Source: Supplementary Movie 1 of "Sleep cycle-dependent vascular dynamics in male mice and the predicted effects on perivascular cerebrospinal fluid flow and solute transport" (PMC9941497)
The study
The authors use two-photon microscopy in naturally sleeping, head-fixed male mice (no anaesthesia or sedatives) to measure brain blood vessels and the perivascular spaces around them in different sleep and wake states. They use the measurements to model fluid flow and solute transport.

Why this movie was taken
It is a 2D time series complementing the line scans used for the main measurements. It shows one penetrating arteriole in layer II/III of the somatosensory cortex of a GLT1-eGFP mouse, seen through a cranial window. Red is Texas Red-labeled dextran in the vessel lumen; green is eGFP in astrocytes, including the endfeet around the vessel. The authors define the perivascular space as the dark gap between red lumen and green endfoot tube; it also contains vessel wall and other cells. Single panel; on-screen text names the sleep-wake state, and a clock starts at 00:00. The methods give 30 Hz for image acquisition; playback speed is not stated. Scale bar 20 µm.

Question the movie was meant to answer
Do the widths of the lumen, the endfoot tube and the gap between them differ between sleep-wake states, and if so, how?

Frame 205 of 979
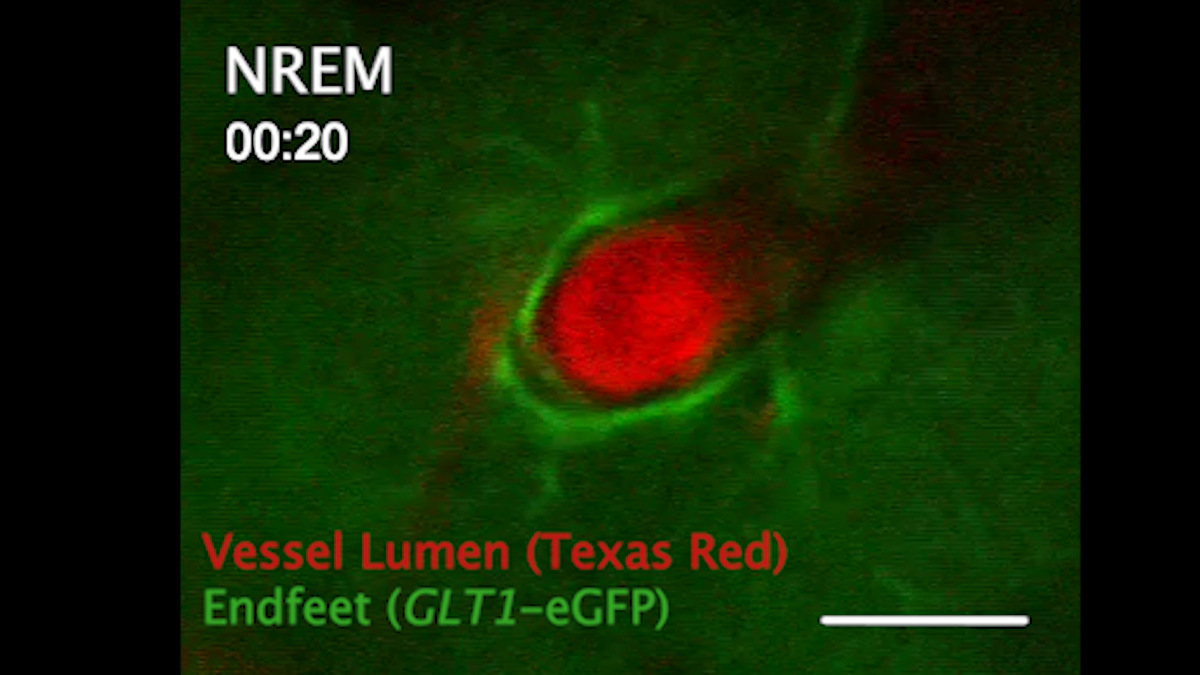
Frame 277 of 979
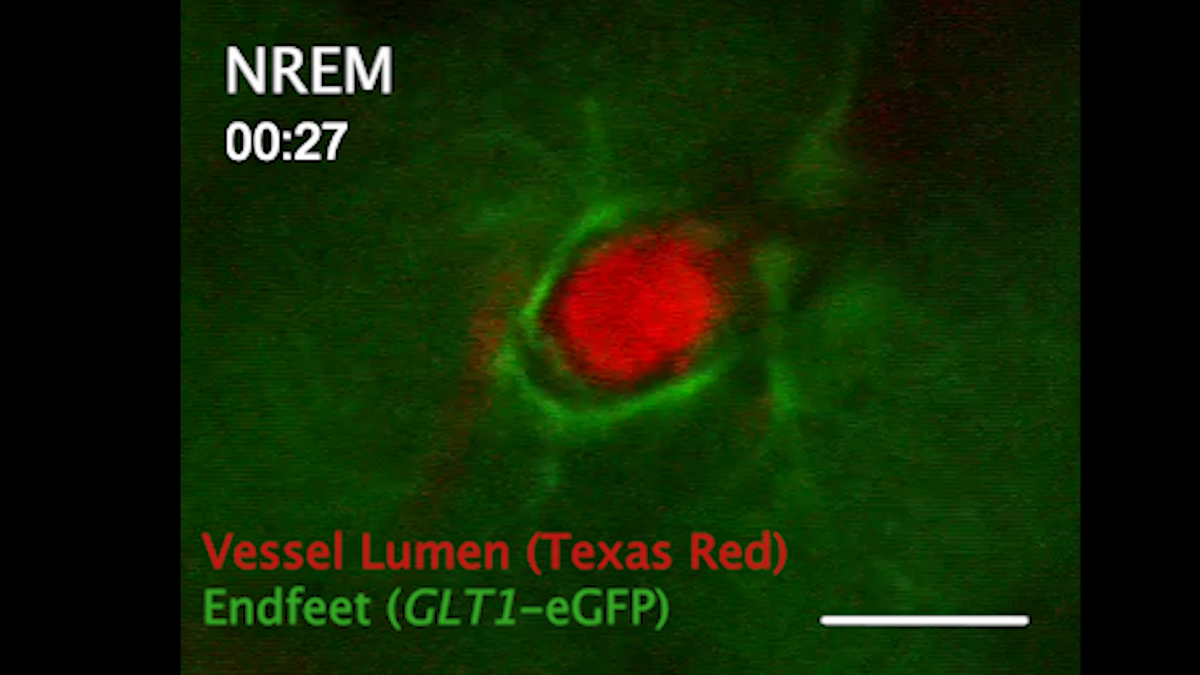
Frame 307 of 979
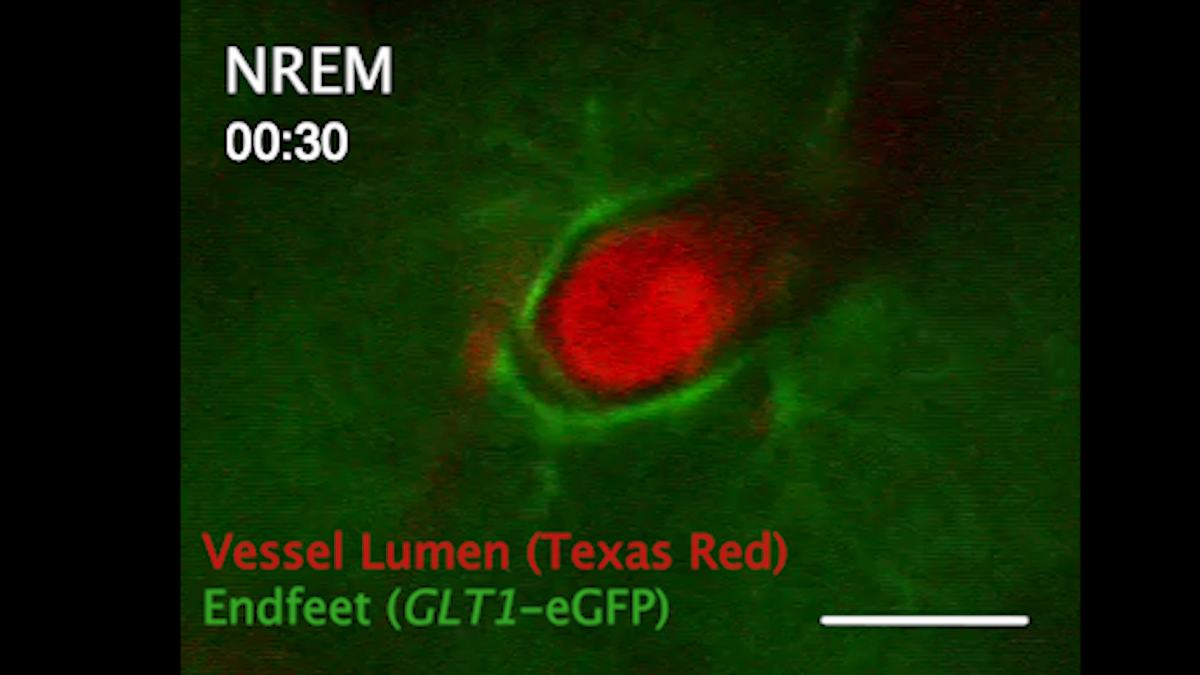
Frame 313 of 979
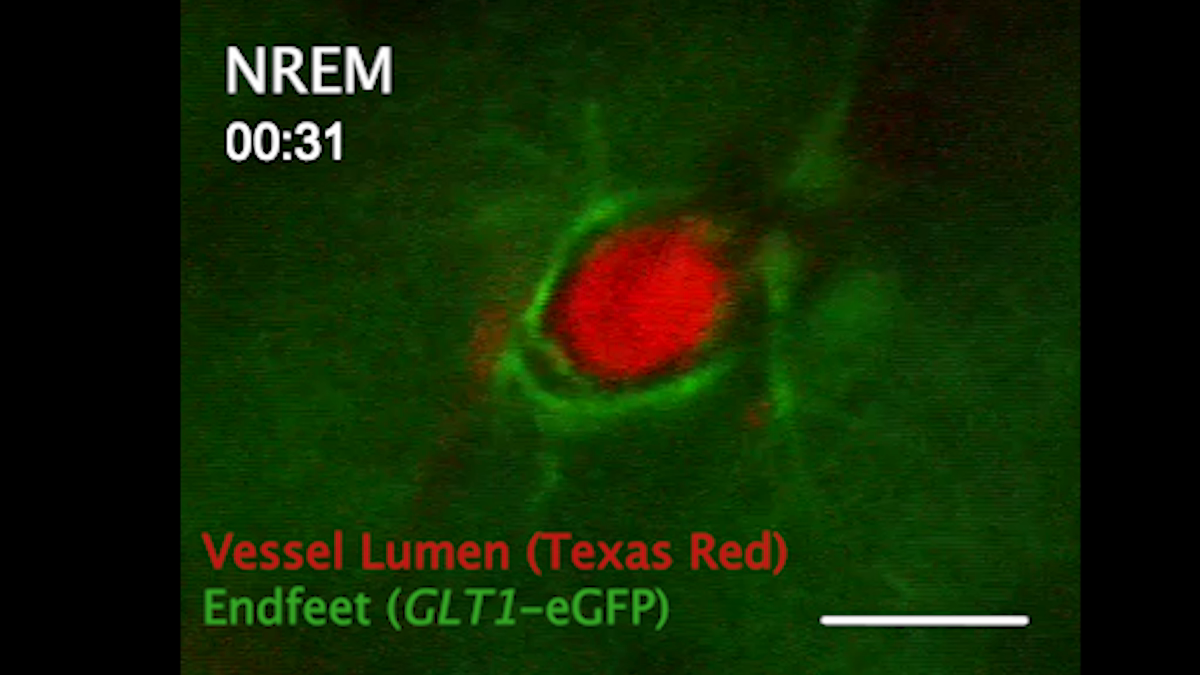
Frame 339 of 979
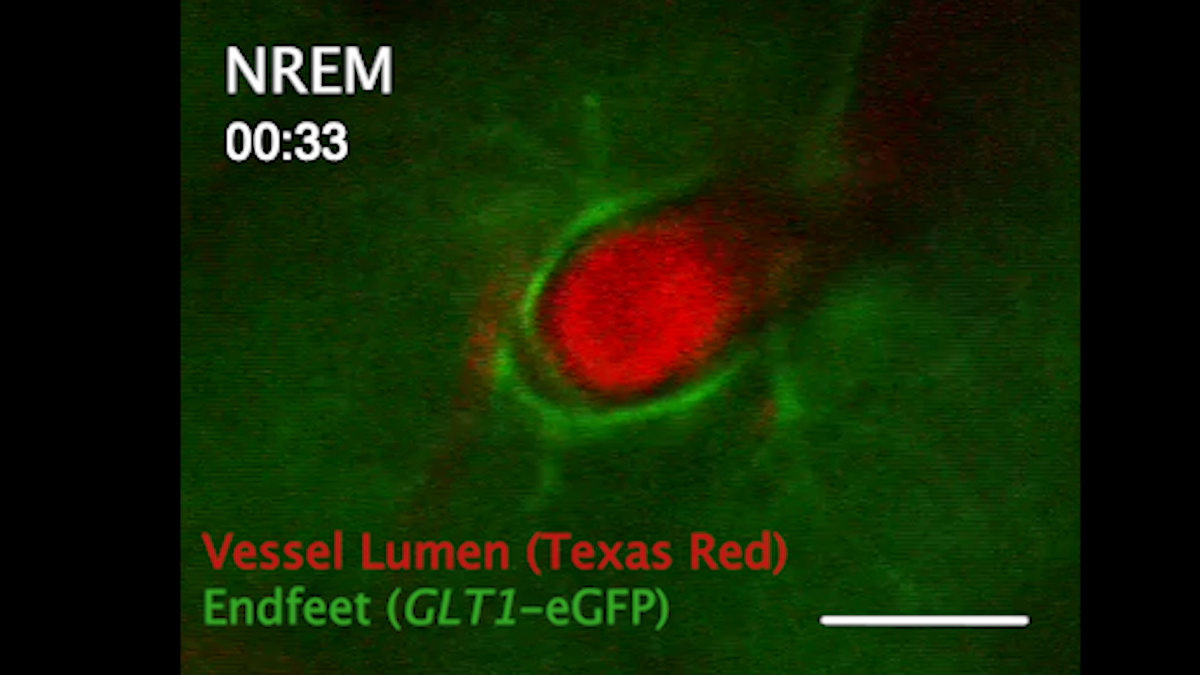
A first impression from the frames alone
After awakening, neighbouring astrocytic profiles return later than the lumen narrows (calibre-tissue hysteresis). In NREM the near profile is sharp whenever the lumen is about 12-13 µm wide (196, 277, 313). After awakening the lumen is already that narrow at 951-959, yet the near profile is still faint and the slanting stretch is still visible. The upper profile returns first (951-959), and the near one only partly by 979. The same calibre therefore goes with two different tissue pictures, so calibre and focal position are not one locked variable. The notes left depth shift and real calibre change entangled; this lag could help separate them. It may reflect slow recoil of neuropil after sustained REM loading, slow emptying of the slanting segment, or slow return of a brain-wide displacement.

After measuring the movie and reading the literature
Tissue picture lags the artery after waking
In one awakening from REM sleep in one mouse, nearby astrocyte structures stayed dim for a few seconds after the artery had narrowed, a mismatch that had begun before waking and came with both a shift of the whole view and a small leftover stretch around the vessel, so the cause is not settled.

When this mouse wakes from REM, its penetrating arteriole narrows within about two and a half seconds, but the astrocytic profile on its far side does not return with it. At a lumen of 13-13.5 µm the profile's normalised eGFP is 1.37 in NREM/quiet wake and 0.83 after awakening; the upper profile is 1.18 against 1.00 and the slanting stretch's dextran 0.106 against 0.154. This is one awakening of one vessel. It is absent from seven of seven NREM constrictions, survives a moving ROI, and is not a splice. The upper profile returns before the near one.

The mismatch does not begin at waking. At 16-16.5 µm the near profile is already 0.41 in IS, 0.27 in early REM and 0.23 in late REM. The tissue picture leaves its NREM relation to calibre before and during REM and has only partly returned when the movie ends.

Why is not settled. Two things are seen. The whole field moved: all six fitted patches end outside their NREM range in y, about 0.8 µm away, and six of seven patches still look less like NREM after in-plane alignment. A change of depth would explain this, the narrower endfoot tube at equal lumen and the dim profile, but depth was not measured. Against it, in-plane translation does not predict the near profile once calibre is removed, and explains only about a third of the deficit.

Second, expansion around the vessel mostly collapses with the lumen, slightly ahead of it, but leaves about 1.2% areal strain at matched calibre, a tenth of the REM value. The profile follows strain beyond calibre in NREM and REM, and a strain-only model nearly removes the deficit while misfitting constricted NREM. Residual expansion is therefore a live rival. Slow emptying of the slanting stretch is another: its dextran also absorbs most of the deficit. These signals covary, and one awakening cannot separate them.

So the reader's general statement stands for this event: calibre and tissue picture are not one locked variable. The named mechanisms remain untested; I give displacement about 0.5, residual expansion 0.25 and the upstream stretch 0.2.

The source paper plots lumen and gap through 15 REM awakenings in Supplementary Fig. 3c, and its 2D trace ends in REM; neither shows neighbouring tissue or matched calibre. The nearest study opened, PMC7441569, found tissue moving with arterioles without delay during locomotion, after aligning images to the vessel. A z-registered volume over several awakenings would decide.

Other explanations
1. Residual local expansion / slow recoil around the vessel (about 0.25, raised from 0.1). For: fitted areal strain at 12.4-13.5 µm is 0.73±0.43% after waking (14 frames) vs -0.50±0.58% in NREM (15 frames), about a tenth of the REM strain; near follows strain beyond calibre (partial r -0.72 NREM, -0.56 REM); a strain-only model leaves -0.05 at 951-979 and +0.09 at 971-979. Against: that model misfits constricted NREM by +0.17; strain t50/t80 is 0.8/1.8 s, ahead of lumen 1.0/2.6 and near 2.4/3.8 on the same sampling; within awakening the partial r with strain is only -0.15; the tube overshoots rather than lags. Depth change could bias the strain fit.

2. Slow emptying/narrowing of the slanting upstream stretch (about 0.2). For: lumen plus slant dextran gives the smallest waking deficit of the models that include lumen (-0.15). Against: slant t50 equals the tube's, and it does not by itself move or alter distant patches. Slant signal also changes with depth, so this does not separate them.

3. Constriction rate alone (<0.05): awakening -2.9, NREM -2.2 µm/s; fast NREM constrictions have no deficit.

4. Bleaching, splice or display (<0.05): background-normalised, QW on the NREM curve, profile recovers, no frame jump.

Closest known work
Nearest, opened: PMC7441569. Two-photon in awake mice, 21 vessels, 7 mice: tissue moves radially with the arteriole, no delay. Same: tissue expansion coupled to calibre. Differs: locomotion, not REM; images aligned to the vessel centre, so bulk shift is removed. It mentions hysteresis for collagen networks only. Left as new: one calibre-matched mismatch of tissue picture through REM and awakening, with residual bulk shift.
PMC7758068, opened: large NREM/REM dilation in head-fixed mice; x-y registration, excessive z motion excluded. No astrocyte or tissue imaging in the passages read.
PMC7318612, not opened: z-motion in single-plane imaging corrected with a reference volume.
PMC9107702, not opened: poroelastic model of dilation deforming tissue.
Ten searches (19-21, 23, 24, 29, 30, 32, 33, 36) showed no report of this loop; the index is limited.

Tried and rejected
My first draft called the loop an artefact and said local strain had almost no loop; a check contradicts both statements as too strong, and they are withdrawn. First registration box touched vessel and text. Checks failed or gave no output. In a check the UL patch locked to the clock and shifts were clipped; a check dropped it. IS frames were excluded from model fits because the label covers spinetop. A pure time lag is rejected: NREM lag is zero and the offset exists in REM. Lumen plus tube made the deficit larger (-0.94). Translation adds little. Within wake, lumen and time are collinear, so the 0.141/s recovery is a weak separation.

